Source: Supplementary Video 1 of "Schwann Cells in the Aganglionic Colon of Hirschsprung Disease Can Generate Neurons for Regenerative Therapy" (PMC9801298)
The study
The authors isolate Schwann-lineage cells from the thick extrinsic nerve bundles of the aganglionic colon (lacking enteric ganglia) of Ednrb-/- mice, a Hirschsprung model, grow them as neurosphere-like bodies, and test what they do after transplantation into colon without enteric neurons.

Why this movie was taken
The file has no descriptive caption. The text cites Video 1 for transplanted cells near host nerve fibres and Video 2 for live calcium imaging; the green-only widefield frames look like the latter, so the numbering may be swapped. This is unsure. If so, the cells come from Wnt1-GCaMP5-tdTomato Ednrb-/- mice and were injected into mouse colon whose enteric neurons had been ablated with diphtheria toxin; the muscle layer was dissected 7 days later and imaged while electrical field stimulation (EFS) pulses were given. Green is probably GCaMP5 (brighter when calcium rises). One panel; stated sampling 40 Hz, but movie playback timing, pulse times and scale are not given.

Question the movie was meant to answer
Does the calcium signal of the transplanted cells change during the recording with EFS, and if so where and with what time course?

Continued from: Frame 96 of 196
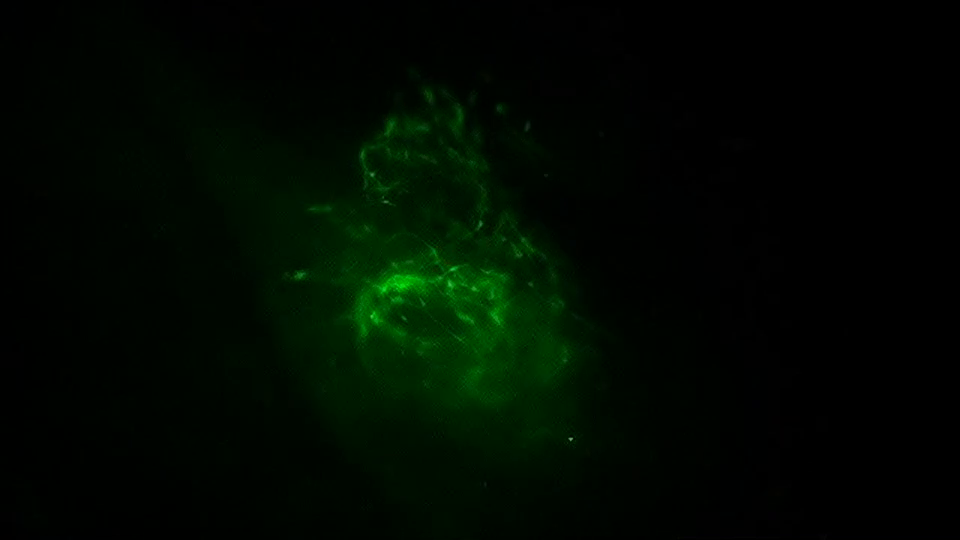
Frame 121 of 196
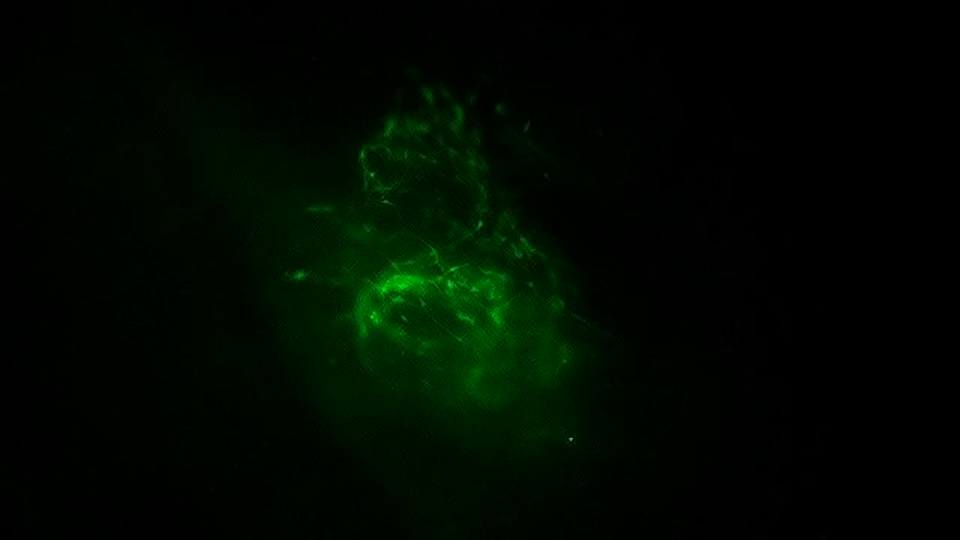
The graft shows one more small local rise and otherwise rests. A spot in the chain of cells between the looser network and the outer edge brightens at about frame 104, peaks near 106 and is back by about 112–117, gaining about a sixth over its surroundings. If this is calcium it is a brief event in a single cell or process, weak enough that I hold it with less confidence than the earlier transients. The crest's rise is largely over by about frame 100.

The slow swell and fall of brightness across this stretch, highest around frames 98–108, is shared by the band, the outlying cells and the tissue beyond the graft. It probably reflects the light level and says nothing about calcium.

A fine process becomes easier to follow between the looser network and the branching cell above the band, probably a neurite or Schwann-like extension; it carries no visible front and its neighbours do not brighten. The muscle does not visibly contract.

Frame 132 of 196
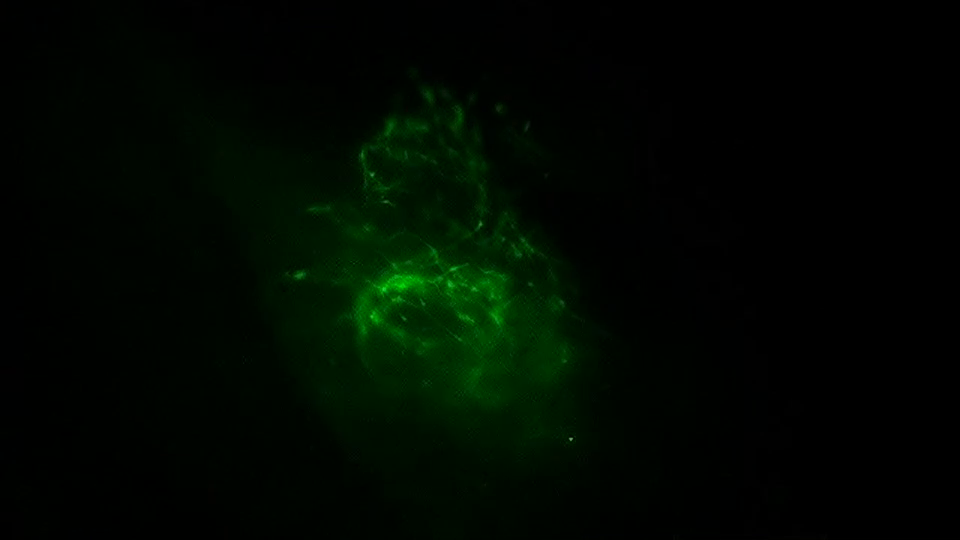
The graft is quiet, with no discrete GCaMP5 rise in the curved band, the looser network, the edge cells or the two outlying elongated cells. The cells that fired earlier, at the outer edge, in the network and between network and band, stay at their resting level, so none of them repeats here.

The whole field dims gradually over these frames. The band's crest and the outlying cells lose a little, and the glow and empty margin lose proportionally more, as expected if the light level falls and the display hides a dark offset. It need not mean calcium clearance in deeper cells.

The fine process between the looser network and the branching cell is traceable partway through, then largely lost by the end, with no change in the cells near it, so it shows a probable extension but not where it ends. The muscle does not visibly contract. At one 40 Hz sample per frame, this adds only about 0.3 s.

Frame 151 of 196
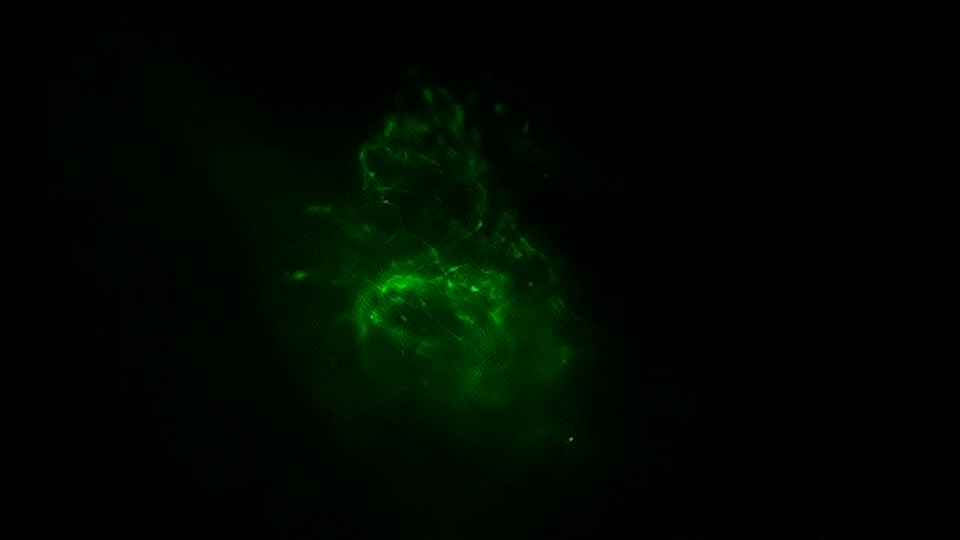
One small cell in the half of the curved band nearer the outer edge fires a clear calcium transient. Its compact cell body is already visible at rest, brightens steeply between frames 138 and 141, then creeps up further and is at its brightest around 151, with no dimming yet. It gains about 30% over its surroundings. At one 40 Hz sample per frame the steep part takes about 0.1 s and the plateau at least 0.25 s. Rapid voltage-gated entry would give the steep onset, and the long, still climbing plateau suggests repeated firing or continued release from stores.

This plateau is longer than that of the edge arc or of the small cell between band and network, both of which turned down within a few frames of peaking. The neighbouring cells, the band's crest and the outlying cells stay near baseline, so the response stays in one cell. No wave spreads and the muscle does not visibly contract. The cell may be neuron-like, but a glial store release is possible, and without pulse times the rise could be evoked or spontaneous.

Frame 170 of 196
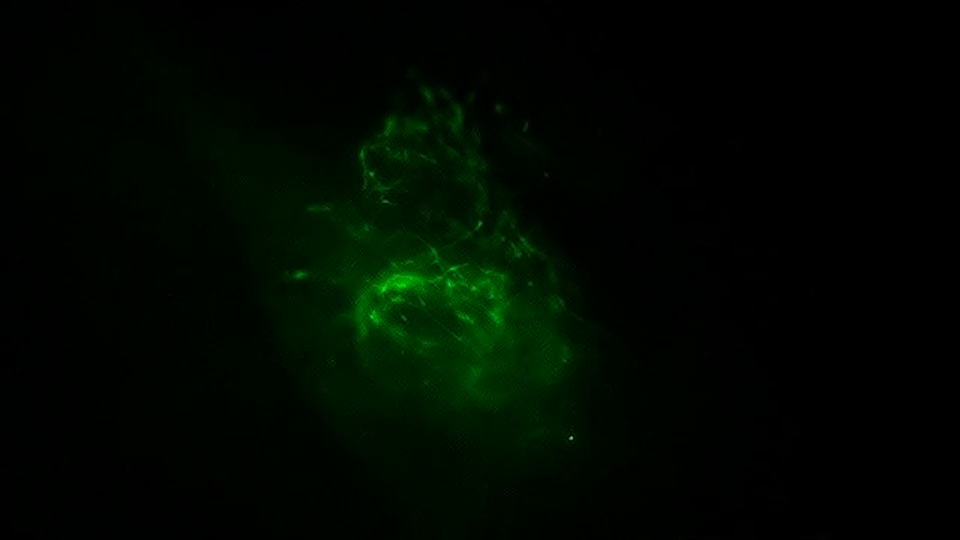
The small cell in the half of the curved band nearer the outer edge completes its calcium transient. It stays near its peak to about frame 154, has lost half of its gain by about 160 and is back near its starting level by 166–170. At one 40 Hz sample per frame the whole event, from frame 139, lasts about 0.7 s: a rise of about 0.1 s, a plateau, then a slower fall as pumps and exchangers probably clear calcium and the indicator releases it.

That asymmetric course fits brief entry, perhaps repeated, in a neuron-like cell, though it does not prove identity. The band's crest, the branching cell and the outlying cells show no matching rise and fall.

At frame 164 the whole preparation jerks sideways for a single frame, by a small fraction of a cell's width, and returns. Every part of the graft moves by the same amount, and smooth muscle contracts over far longer times, so this is probably a mechanical knock and not a contraction. No cell starts to brighten in the few frames after it. Whether EFS evoked the cell's transient is still unknown.

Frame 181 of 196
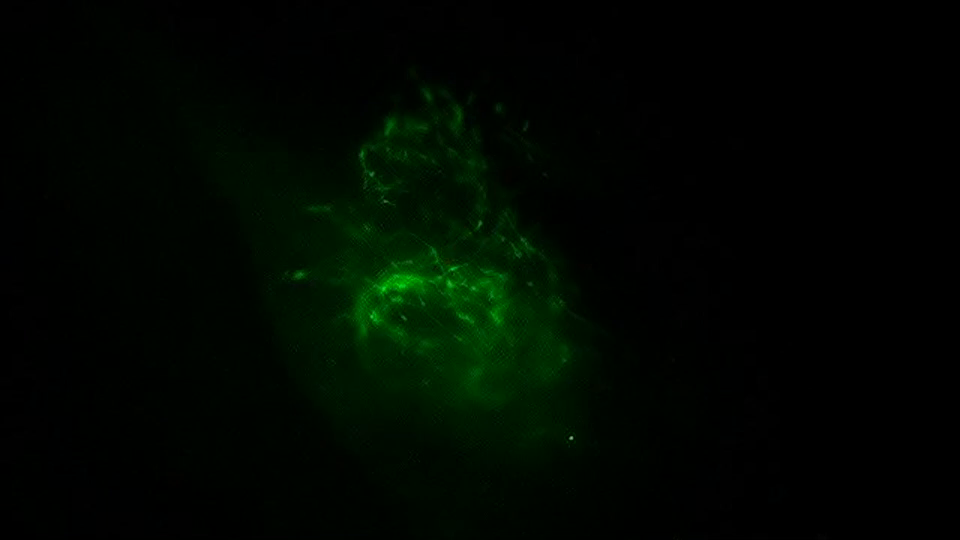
The graft is back at resting calcium, and the small cell in the band half nearer the outer edge does not fire again. It stays at its faint pre-rise level, as expected if pumps and exchangers have restored its calcium, but at one 40 Hz sample per frame this adds only about 0.3 s. The cells that fired earlier, at the outer edge, in the looser network and between network and band, are also silent. No cell has yet shown a clear second transient, so no rhythm links any of them to repeated pulses.

The band's crest, the branching cell and the two outlying cells stay near baseline, and the muscle does not visibly contract. The process crossing the band's gap is traceable until about frame 179, then largely lost by 181, as is the fine one between the looser network and the branching cell. Such a sudden, shared loss with no preceding rise, while the field dims, more likely reflects faint detail dropping out than calcium clearance.

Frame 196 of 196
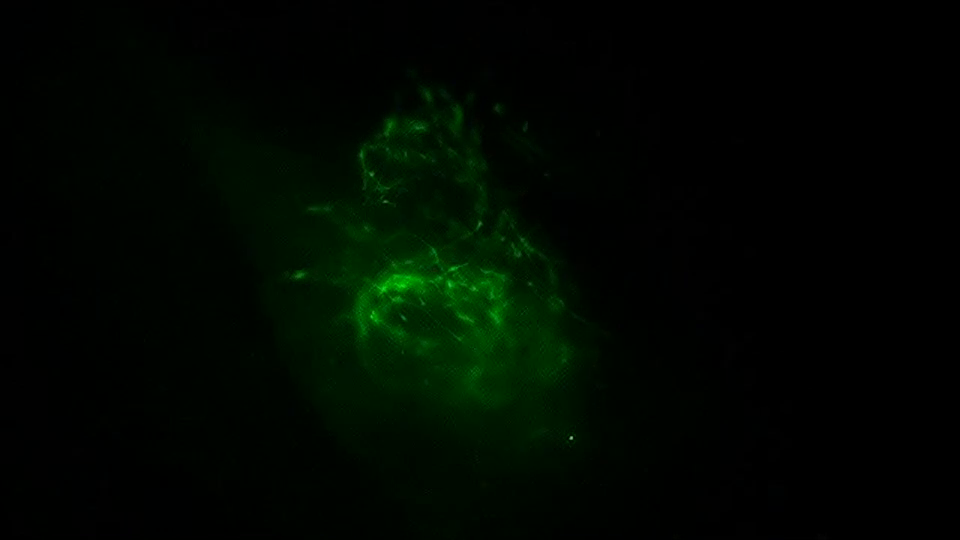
A cell in the looser network is starting a new calcium transient as the recording ends. One of its bright elongated cells, at rest until about frame 186, brightens slowly at first and then steeply over the last three or four frames, and is about 40% above its earlier level at 196, still rising. The cells beside it and the rest of the field do not follow, so it is a local event. At one 40 Hz sample per frame the rise has taken about 0.25 s so far, with no sign yet of a peak. A slow foot before a steep rise could mean summing inputs or store release building on itself.

The band cell that fired before, the edge cells and the outlying elongated cells stay at rest. The process crossing the band's gap becomes traceable along most of its length by about 189, ending in a small bright point that could be a varicosity or growing tip, with no travelling front.

The graft therefore ends active in one place. No wave crosses it and the muscle does not visibly contract. Without pulse times, neither this rise nor the earlier ones can be assigned to EFS.

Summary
This is very probably the calcium recording: the paper's other movie is a rotating three-label confocal volume with no time course. GCaMP5 would then report calcium in the transplanted Wnt1-lineage cells only. The graft forms a dense curved band, a looser network with fine processes and two outlying elongated cells. Times assume one 40 Hz sample per frame, about 4.9 s in all.

The graft shows a series of local calcium transients at different places and times. An arc and a point at the outer edge rise at frames 24–28 (about 0.6–0.7 s) and recover by about 40, while a faint cell in the looser network is raised from about 28 to 49. One limb of the band rises from about frame 61, and the strand continuing from it follows some six frames later. A small cell between band and network fires at frames 65–67 (1.6–1.7 s), reaches half decay at about 79 and is back by 96. A faint elongated cell outside the network peaks at 79 (2.0 s). Small rises follow at the band's crest (peak 92) and in the chain near the outer edge (peak 106). A small cell in the band rises from frame 139 (3.5 s), is highest near 151 and recovers by about 166. A network cell is rising at the end (frames 186–196). Slower brightening and dimming of the whole field, including tissue beyond the graft, is probably illumination. The preparation jerks rigidly for one frame at 164; no muscle contraction is visible.

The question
Yes, the calcium signal changes, in about ten separate sites, and no graft-wide rise occurs. The clearest are the edge arc (about 90% brighter, half decay about 0.1 s after its peak), the cell between band and network (about 90%, half decay about 0.25 s) and the band cell (about 30%, lasting about 0.7 s). Rises are mostly quick and falls slower. Onsets are spread over the movie, with two loose groups near frames 24–28 and 61–72, and no cell clearly repeats. The movie cannot say whether EFS caused any of them, because pulse times are unknown. Pulses should excite neurons at once, whereas enteric glia do not respond to EFS directly but after a delay [PMC3801083]; without the pulse, delay cannot be measured. The real times also depend on the assumed frame rate, and percentages on the display scaling.

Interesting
1. The cells fire one by one. Embryonic enteric neural crest cells also show mostly asynchronous, non-propagating single-cell calcium events, and that activity is driven by EDN3/EDNRB [PMC12876838]. These grafted cells lack Ednrb, so any spontaneous activity here would need another drive. Confidence that they fire separately is high; that it is spontaneous, low. Recording with and without timed pulses, with tetrodotoxin and with calcium channel blockers, would decide.

2. Time courses differ. The edge arc and the cell between band and network rise fast and decline, the band cell holds a plateau, and the elongated cells rise more slowly. These could be neurons and glia-like cells, or the same type firing once or repeatedly. Staining the same cells for HuC/D and S100β would test this.

3. The rise in one band limb seems to move along a strand over about six frames. It could be calcium spreading within one cell or between neighbours, or two cells firing in turn; confidence is low to moderate. Sharper optical sections with gap junction or purinergic blockers would separate these.

